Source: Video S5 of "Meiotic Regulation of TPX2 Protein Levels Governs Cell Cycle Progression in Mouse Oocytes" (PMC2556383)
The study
The authors examine the role of TPX2, a target of the small GTPase Ran, in mouse oocytes, which lack centrioles. They alter its level by siRNA or by expressing tagged protein, and film maturing oocytes cultured in vitro.

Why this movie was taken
It is the control for a TPX2 knock-down filmed in the same way. A prophase-arrested oocyte from an OF1 female was injected with control siRNA (siCo) and cRNA for RFP-tagged histone (H2B), held in prophase for 5 h with milrinone, then released to mature. Histone-RFP labels the chromosomes; microtubules are not labelled. One panel, one greyscale fluorescence channel, 20X objective, one image every 20 min. Times are relative to germinal vesicle breakdown (GVBD, equivalent to nuclear envelope breakdown). The caption places the clock lower left, but in the last frame it is lower right and reads 15 h; the supplied first frame shows no readable clock. Scale not given.

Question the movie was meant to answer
How do the arrangement, shape and position of the chromosomes change over time in a control oocyte?

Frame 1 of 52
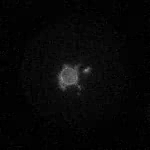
The system is a fully grown mouse oocyte held in prophase I, whose 20 pairs of homologous chromosomes will be sorted without centrioles. High cAMP keeps CDK1 low during arrest. Milrinone sustains that cAMP by blocking PDE3A, and washing it out lets CDK1 activate and the nuclear envelope break down. From other work, microtubules then assemble around the chromosomes and from acentriolar organising centres, forming a bipolar spindle over several hours. Actin carries this spindle to the cortex, where half the chromosomes leave in a small polar body and the egg stops in metaphase II. TPX2 promotes spindle assembly, so this control shows the chromosome behaviour expected when it is present; the spindle must be inferred from histone-RFP.

The oocyte is still in prophase, with its chromatin decondensed: no separate condensed bivalents can be seen. Histone-RFP forms a bright rim around a smooth, round body, with fuzzy strands radiating outward and one bright clump apart from it. This most likely is chromatin wrapped around the nucleolus, the "surrounded nucleolus" state typical of competent, transcriptionally silent oocytes, with the clump perhaps a chromocentre. The round body spans only about a sixth of the oocyte's diameter, while the nucleus of a companion control oocyte spans more than a quarter, so a nucleolus inside a larger, unlabelled nucleus fits better than a whole nucleus. Counting the intervals back puts this roughly an hour before GVBD.

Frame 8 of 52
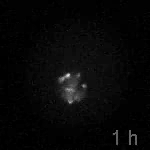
The oocyte has resumed meiosis: CDK1 activity has presumably risen far enough to break down the nuclear envelope and drive condensin-dependent compaction, and the clock now reads 1 h after GVBD. Before breakdown the separate chromatin clump shifted around the rim while the rim stayed intact, which favours a nucleolus inside a larger nucleus. At 0 h the rim was gone and histone-RFP had gathered into a few bright masses, as expected when the nucleolus disassembles and its chromatin condenses.

Over the next hour the chromosomes spread from that compact cluster into scattered bodies, several at the edge of a dim haze that is probably out-of-focus chromatin. Fewer than 20 bodies are distinct, so some bivalents are probably grouped or out of focus. In other mouse oocytes, a growing microtubule ball pushes chromosomes outward at this stage; that is likely here, but unlabelled. No plate has formed. The group as a whole also leaves the oocyte's middle: its centre now lies about a third of the oocyte's radius off-centre in projection, probably because the chromosomes spread through a nucleus that was itself eccentric, although some drift or turning is possible.

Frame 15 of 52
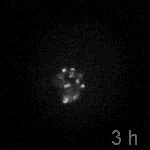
The oocyte is in early prometaphase I, with its bivalents compacting and separating but not yet aligned. Over these 2 h 20 min the histone-RFP masses resolve into about ten small, sharp bodies as the haze thins, probably through continued condensin action, though chromosomes moving into focus would also help. The territory stays nearly the same size, only slightly longer, so spreading was mostly over by 1 h. Reorganisation is now local and slow: a short rod near the middle turns gradually and ends up two-lobed, perhaps one bivalent, while a neighbour at the edge barely moves.

Most bodies lie around the periphery, which fits chromosomes held on the surface of a microtubule ball, or a belt around a young spindle seen obliquely; without labelled tubulin this movie cannot separate them. In a companion control oocyte with labelled tubulin, the microtubule mass is already about one and a half times longer than wide from 1 h 20 min, which favours a belt. In other mouse oocytes, stable kinetochore attachments follow spindle bipolarization (PMC12214816), so the absence of a plate or cortical drift at 3 h 20 min is expected, not a defect.

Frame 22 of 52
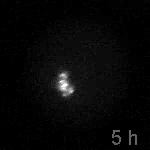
The bivalents are congressing into a metaphase-like band, which implies that the spindle is by now bipolar. The main change was fast: the chromosomes were still scattered, partly in a ring, about 20 min after the last note, yet formed an oblique band by the next image. Several bivalents then appear as parallel rods lying across the band, as expected if homologous kinetochores are pulled toward opposite poles while chiasmata hold them together. This suggests a spindle axis across the band, though stable attachment is not proven.

Refinement is slower. One chromosome lies off the band at about 4 h 40 min and is no longer separate 20 min later, having probably congressed or left focus. The band tightens, brightens and rocks in tilt, but stays bent and lobed at 5 h 40 min, so alignment is incomplete. Rotation of a chromosome belt to edge-on could exaggerate the sudden narrowing. The group has shifted only slightly and still lies a little over a third of the oocyte's radius from its centre, with no clear cortical migration, and homologues have not separated.

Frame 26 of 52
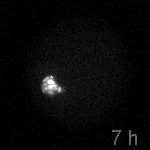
The metaphase I chromosomes are now moving toward the nearest cortex, probably carried by their spindle. Over about 80 min the whole histone-RFP group, trailing edge included, drifts outward within the oocyte's faint outline, faster toward the end. This is more than a change of shape, and it runs roughly along the spindle axis inferred earlier. In other mouse oocytes, a formin-2 and myosin-dependent actin network drives such migration pole-first; here actin and the poles are unlabelled.

The bivalents first sharpen into a ladder of parallel rods across the band, supporting biorientation. Then faint chromatin on the cortical side becomes distinct, and by 7 h the band is a broad, rounded cluster with a knob at one end. The plate has probably tilted as the spindle turned, showing more of its face. Partial loss of alignment cannot be excluded, but with no two separated sets, anaphase I has not visibly begun.

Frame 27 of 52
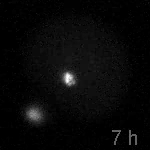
The oocyte has gone through anaphase I and is probably extruding its first polar body: the single histone-RFP cluster has become two sets, separated by roughly an oocyte radius, within one 20-min interval (about 7 h 20 min). In other mouse oocytes, the APC/C destroys securin and cyclin B1, freeing separase to cleave arm cohesin. Chiasmata then release and homologues part, while protected centromeric cohesin keeps sister chromatids paired.

One set lies beyond the oocyte's faint outline, as expected for polar-body chromosomes; it looks dim and wide, most likely because it is out of focus, since the two sets carry similar total histone-RFP. The retained set is compact and bright, with no obvious lagging chromatin between them. It lies farther inward than the metaphase cluster did, probably through anaphase spindle elongation, yet the midpoint between the sets lies somewhat farther outward. That fits a further push toward the cortex, as formin-driven actin does after anaphase onset in other mouse oocytes (PMC6168559), though this oocyte may also have turned. Cytokinesis is unconfirmed because membrane is unlabelled. The broad cluster at 7 h, which I read as a tilted plate, may already have been entering anaphase.

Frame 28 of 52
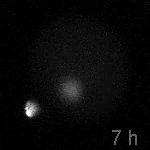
The oocyte keeps its two chromosome sets apart after anaphase I, with one still beyond the faint cytoplasmic outline, as expected for a first polar body that is forming or already cut off. The sets have swapped focus within 20 min: the outer one is now sharp and the retained one is a broad, dim haze. That supports the earlier reading that dimness here reflects depth, not loss of chromatin.

The outer set is now a compact, lobed mass, so its chromosomes remain condensed with no sign of a re-formed nucleus; the retained set is too blurred to judge. In other mouse oocytes, CDK1 activity falls only partly and then rises again, carrying them into meiosis II without an interphase.

The projected gap between the sets narrows modestly, mainly because the retained set shifts cortically. The oocyte and polar body have probably tilted, perhaps during cytokinesis, though spindle shortening or recoil after maximal elongation could contribute. No metaphase II plate is visible.

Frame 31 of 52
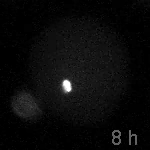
The oocyte's retained chromosomes are condensed and clustered, as expected on entering meiosis II without an interphase. That set was too blurred to judge an hour ago. It comes into focus over 40 min, then holds as a compact, slightly lobed bar, with no sign of a re-formed nucleus. Its long axis lies nearly perpendicular to the line toward the polar body, fitting univalents gathered across a spindle that still points that way. This is either a late anaphase I set or an early metaphase II plate; unlabelled tubulin leaves that open, and no lagging chromosomes are seen.

The polar-body chromosomes go the other way, from a sharp mass to a broad, faint cloud, mostly within 20 min. The cloud's total histone-RFP stays within about a fifth of that of the sharp mass, so the signal has spread rather than disappeared. Repeated focus exchange makes depth the likeliest cause; dispersal of the chromatin inside the polar body is possible, but early loss by degradation is not supported.

The gap between sets changes little, so separation is stable. The retained set sits well inside the outline in projection, though it may lie beneath cortex above or below.

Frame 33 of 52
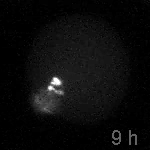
The oocyte's retained chromosomes are probably reorganising into a prometaphase II arrangement. The compact bar first divides into a large and a small histone-RFP mass by 9 h. About 20 min later it has opened into a large cluster with a projection, a bright body and a dimmer beaded strand that curves away. In other mouse oocytes, the spindle is rebuilt after anaphase I and univalents spread before congressing. Tilting of a ring or plate could also reveal such substructure. The pieces are too unequal for an obvious anaphase II.

This makes the bar at 8 h 40 min more likely a late anaphase I set than an early metaphase II plate.

The polar-body haze changes little at first, then shifts inward over the oocyte's edge and brightens, with patchy chromatin inside. The gap to the retained set therefore narrows sharply in projection, probably because the oocyte or polar body turned. The returning signal weakens the case for degradation. The polar body also outshines the much thicker oocyte cytoplasm, so its signal is unlikely to be just unincorporated histone-RFP carried over from the oocyte.

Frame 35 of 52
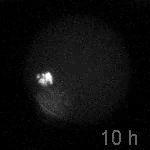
The oocyte is drawing its retained chromosomes back into one group, as expected while a meiosis II spindle reassembles around the univalents. About 20 min after the last note, the beaded strand is no longer distinct and a small histone-RFP body lies well apart on the cortical side. By 10 h the set is a single lumpy cluster with a small body at its cortical edge, perhaps the same chromosome. Regathering supports prometaphase II and further weakens any reading of anaphase II, but no narrow plate has formed, so alignment is incomplete or the plate is seen obliquely.

The whole cluster also lies closer to the cortex, beside the polar body. In other mouse oocytes, Arp2/3-driven actin flow holds the meiosis II spindle beneath the cortex; here, rotation of the oocyte could give the same shift, since the direction to the polar body has changed too.

The polar-body signal fades and spreads, losing its patches; its thin arc may be a defocus fringe, so chromatin breakdown there remains unproven.

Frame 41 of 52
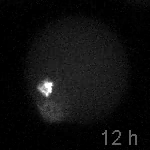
The oocyte has gathered its retained univalents into one compact group near the cortex, probably approaching or holding metaphase II. The small outlying histone-RFP body joins the cluster within about 40 min, when the set briefly looks like a short, thick bar. It then rounds up, shows a rosette of bodies split by radial gaps, and at 12 h forms an uneven ring around a dimmer centre. A chromosome plate turning between edge-on and face-on would give this sequence, although incomplete alignment could also contribute. No second set separates, consistent with the cytostatic-factor arrest that, in other mouse oocytes, uses EMI2 to restrain the APC/C until fertilisation.

The cluster stays beside the polar body and drifts slowly toward it, perhaps as the oocyte turns. The polar-body signal narrows by over a quarter and brightens around 11 h, then broadens again, while its total barely changes. A reversible change with no gain or loss fits a shift in depth better than progressive breakdown. No sharp mass appears, even when the retained set blurs, so dispersed chromatin is still possible.

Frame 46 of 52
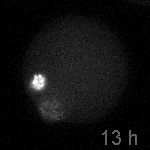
The oocyte is holding its retained chromosomes as one condensed group, consistent with metaphase II arrest: over about 100 min no second set leaves and no nucleus re-forms. The ring sharpens by 12 h 40 min into a rosette of rods pointing outward, as expected for univalents on a plate seen nearly face-on. It then closes into a lobed mass, reopens as a curled ring, and by 13 h 40 min is a rounder, denser disc. Its halo is probably defocus, not decondensation. These shape changes may be small tilts of a plate or univalents still settling, so full alignment is not proven.

The group also shifts toward the nearest cortex and away from the polar body, reversing its earlier slow approach. Spindle movement along the cortex or turning of the oocyte could do this. If the view is face-on, the spindle lies parallel to that cortex, as is usual in mouse eggs.

The polar body keeps its diffuse, grainy signal, with almost constant width and total brightness. Its chromatin is therefore not visibly being lost, but a steady blur cannot tell dispersed chromatin from chromosomes lying at another depth.

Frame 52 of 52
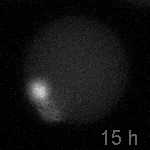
The oocyte ends the movie still holding one retained chromosome set near the cortex, which fits metaphase II arrest through 15 h 40 min: no second set separates and no nuclear rim appears. The set lengthens slightly by 14 h, perhaps a plate tilting, then loses its lobes over the next 40 min and stays a smooth, dimmer, wider haze. Defocus is the likeliest cause, since its total histone-RFP has not fallen. Decondensation after spontaneous activation cannot be strictly excluded, but a second polar body would usually form first and none is seen. That total is roughly twice what the set carried when similarly blurred at 7 h 40 min, while the polar body's has changed little, so the oocyte has probably kept loading new histone-RFP onto its own chromosomes and not onto those it expelled.

The set also slides back along the cortex toward the polar body, until their signals touch in projection. Meanwhile the polar-body signal narrows but keeps fine streaks at its edge, so the chromosomes probably changed depth relative to it as the oocyte turned or the spindle moved.

The control thus condenses its chromosomes, aligns them over about 5 h, moves them cortically, segregates them once near 7 h 20 min and regathers the retained set, the sequence against which TPX2 loss can be compared.

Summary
The mouse oocyte separates its homologous chromosomes once, into an egg and a polar body, using a spindle built without centrioles. CDK1 activity presumably drives nuclear breakdown and condensation; the spindle, unlabelled here, must be inferred from histone-RFP.

Chromatin first surrounded a probable nucleolus near the oocyte's centre. The rim disappeared at 0 h, and by 1 h condensing bivalents had spread into a rounded territory about a third of a radius off-centre, where they sharpened until about 3 h 20 min. They gathered abruptly into a band near 4 h and refined it until about 6 h, implying a bipolar spindle. The group then moved toward the cortex; by 7 h its centre lay about 0.6 of the way to the oocyte's edge, still short of the cortex. Homologues were separated by 7 h 20 min, one set lying beyond the oocyte's outline, as expected for a polar body.

The retained set stayed condensed, loosened around 9 h and regrouped near the cortex by 10 h. It formed a ring or rosette at 12–13 h and remained one group to 15 h 40 min, consistent with metaphase II arrest.

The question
Control chromosomes change from decondensed chromatin around a round body (frame 1) to scattered bivalents (frames 8 and 15), then to a compact, bent band that is still only about 0.4 of a radius off-centre at 5 h 40 min (frame 22). They move outward by 7 h (frame 26) and divide into two sets with similar histone-RFP, about an oocyte radius apart (frames 27 and 28). The retained set disperses briefly, regathers beside the polar body (frames 33 and 35) and forms a ring or rosette (frames 41 and 46).

The movie answers clearly for the order and timing of meiosis I, but only partly for alignment, true cortical distance and metaphase II, because depth, oocyte rotation and late blur (frame 52) confuse them. One oocyte cannot show variation, or TPX2's role without the knock-down.

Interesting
First, the retained chromosomes loosen into unequal pieces around 9 h and regroup by 10 h. Univalents may lose their shared arrangement while the meiosis II spindle is rebuilt. Confidence is moderate, since tilt could exaggerate it. Confocal stacks with labelled tubulin and kinetochores would test this.

Second, polar-body chromosomes are compact at 7 h 40 min, but their signal is diffuse from about 8 h 20 min onward, with a total that stays roughly constant. The signal therefore spreads without being lost. It narrows and broadens reversibly around 11 h and narrows again at the end, which favours a change in depth, but decondensation inside the polar body remains possible. Degradation is not supported. Depth stacks with a DNA dye and lamin staining would separate these.

Third, the oocyte's cytoplasmic signal stays flat through breakdown and until about 6 h, then rises more than twofold by the end while the background outside stays dark. There is no step at breakdown, so release from the nucleus does not explain it; continued translation or maturation of histone-RFP could. The retained chromosomes roughly double their histone-RFP after anaphase while the polar body's total changes little, as if the polar body were cut off from the oocyte's supply. Confidence is moderate, because saturation and overlap with the oocyte limit the measurement. Calibrated imaging with cycloheximide added after meiosis I would test continued synthesis, and a membrane label would date the closure.

